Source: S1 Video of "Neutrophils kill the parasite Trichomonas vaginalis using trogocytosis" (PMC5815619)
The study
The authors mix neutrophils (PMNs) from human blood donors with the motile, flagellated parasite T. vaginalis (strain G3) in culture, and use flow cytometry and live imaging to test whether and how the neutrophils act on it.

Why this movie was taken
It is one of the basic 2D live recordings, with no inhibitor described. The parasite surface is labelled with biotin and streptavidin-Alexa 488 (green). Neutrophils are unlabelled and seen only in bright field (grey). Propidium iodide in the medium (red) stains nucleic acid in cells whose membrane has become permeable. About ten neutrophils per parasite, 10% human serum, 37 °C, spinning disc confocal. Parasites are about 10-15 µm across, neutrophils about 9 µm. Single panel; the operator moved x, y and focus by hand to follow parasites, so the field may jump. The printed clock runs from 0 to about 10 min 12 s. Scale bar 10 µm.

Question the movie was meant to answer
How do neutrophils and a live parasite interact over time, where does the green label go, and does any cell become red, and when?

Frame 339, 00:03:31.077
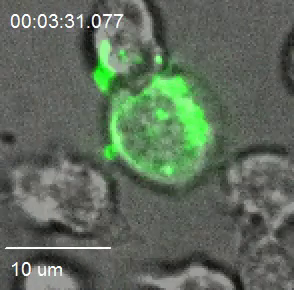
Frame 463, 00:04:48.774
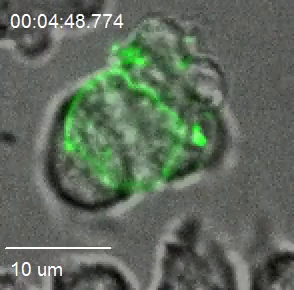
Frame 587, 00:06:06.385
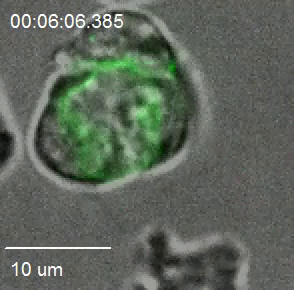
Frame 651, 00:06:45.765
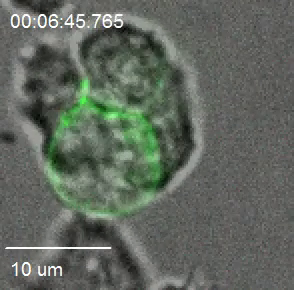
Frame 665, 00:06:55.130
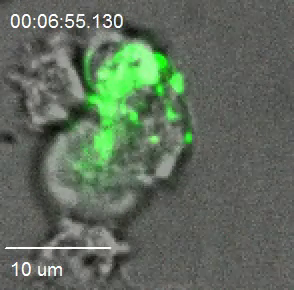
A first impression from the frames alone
Neutrophils seem to remove pieces of a still-sealed parasite for minutes before it becomes PI-positive. The frames show parasite surface label as tongues, then as separate-looking pieces within neutrophil outlines: a piece in the flank neutrophil at 4:25-4:34, and an isolated spot in another neutrophil at 6:48 and 6:58. The parasite stays a closed, PI-free body until about 9:07, and PI appears inside it at about 9:10-9:15. The order (contact, piecemeal label transfer, then permeability) is what trogocytic killing predicts. Whole-cell phagocytosis or lysis followed by clean-up would give a different order. The background predicts neither the route nor the order. Cause is inferred: no cut is cleanly seen, and serum complement or granule toxicity is not excluded.

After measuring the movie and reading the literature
Neutrophils bite a parasite before it dies
In two of two movies that follow a parasite until it dies, human neutrophils carry pieces of a Trichomonas parasite's surface for minutes before the parasite leaks dye, which the source paper already reports as its main result using this very movie.

What this movie cannot show comes first. It has no neutrophil membrane marker, one focal plane at a time, and no inhibitor, so neither the cut nor the cause of death can be tested in it. No control movie was available.

What is seen is one parasite, followed from first contact to death. Green label is drawn over the upper neutrophil from 3:31. At 4:25-4:34 a discrete green body sits within the outline of a flank neutrophil while the parasite stays a closed circle. A faint haze still joins this body to the rim, so it may not be detached. A later spot in another neutrophil, at 6:48-6:58, is isolated down to background in three of three frames.

The parasite shows no propidium iodide at 9:08. Red rises from 9:10 and is unmistakable by about 9:17, some 4 min 45 s after the flank piece and 2 min 20 s after the isolated spot. Three results limit this. A refocus at 9:58 changes the red signal about threefold, so onset depends on the plane. One tiny red-yellow spot appears in a flank neutrophil region in a single sampled frame at 6:51 and is unexplained. And it is one cell.

The second movie repeats the order: its cluster carries green pieces for minutes and turns red at 8:45, while two earlier red signals lie outside it. The third shows early engulfment in 3D and no death. So the order holds in two of two movies that reach death.

The best explanation is biting of a live, serum-coated parasite, then membrane failure. The paper's own tests support it: pieces inside neutrophils and loss of killing with engulfment inhibitors, loss of bites and killing with a protease inhibitor, no killing without contact although the neutrophils were active, and whole uptake of dead parasites. Bites as the sole cause are less certain. The authors keep directed degranulation open and find 9% of deaths without a visible bite, and a 2025 paper finds two strains that are bitten as often but resist rapid killing.

None of this is new. It is the paper's title, this video's title and Fig 4A, with 96 deaths counted beside it. The first reader saw and reasoned well and reached the published conclusion, so the score is low.

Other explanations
Contact-dependent degranulation kills, with bites incidental or helping: about 25%. For: serine proteases are required, 9% of deaths have no visible bite, and the authors keep it open. Against: bites accumulate minutes before PI, and activated neutrophils do not kill across a membrane. The movie cannot separate it from biting.

Serum complement lysis without neutrophils as the main cause: about 3%. For: iC3b on the parasite, serum required. Against: no killing across a trans-well, lost with cytochalasin D.

Whole phagocytosis, or lysis then clean-up: about 2%. Against: order, and dead parasites are taken whole, not in spots.

Piece still connected out of plane, or on the neutrophil surface: about 20% for the flank piece (haze bridge), about 5-10% for the isolated spot. Against in general: the paper's 3D views and internalisation scores.

Passive shedding of label: about 3%. Against: no transfer to Jurkat cells, which are a weak control because they differ in much else.

PI present earlier but out of focus: about 10-15% for a shift above one minute.

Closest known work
PMC5815619 (opened): the source; same movie, same claim, quantified. Nothing is left as new.
PMC12345268 (opened at passages): mBio 2025; same kind of assay, four strains bitten about 10-15 times per parasite; differs by showing two strains that resist rapid killing and reseal membranes faster.
PMC7536067 (opened at passages): review restating the result; cites a 1980 report of killing by disruption and fragmentation (1980 paper not opened).
PMC5574710 and PMC6495370 (not opened, abstracts only): Entamoeba biting and killing human cells; a different biter.

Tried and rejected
Early red-minus-blue bumps as early PI: rejected in the frames checked, which are bright green with no red excess; the tiny red-yellow spot of frame 659 is real signal in one sampled frame but not at the later PI site, left unexplained. Early red in S2 as death of that parasite: rejected, it is a drifting speck and an object at the field edge. Display rescaling as the cause of late red: rejected for onset. The jump at frame 959 is a focus change. Green threshold at 20 merged the flank piece with the rim, so a path-minimum measure was used; by that measure the flank piece failed full separation and the later spot passed.

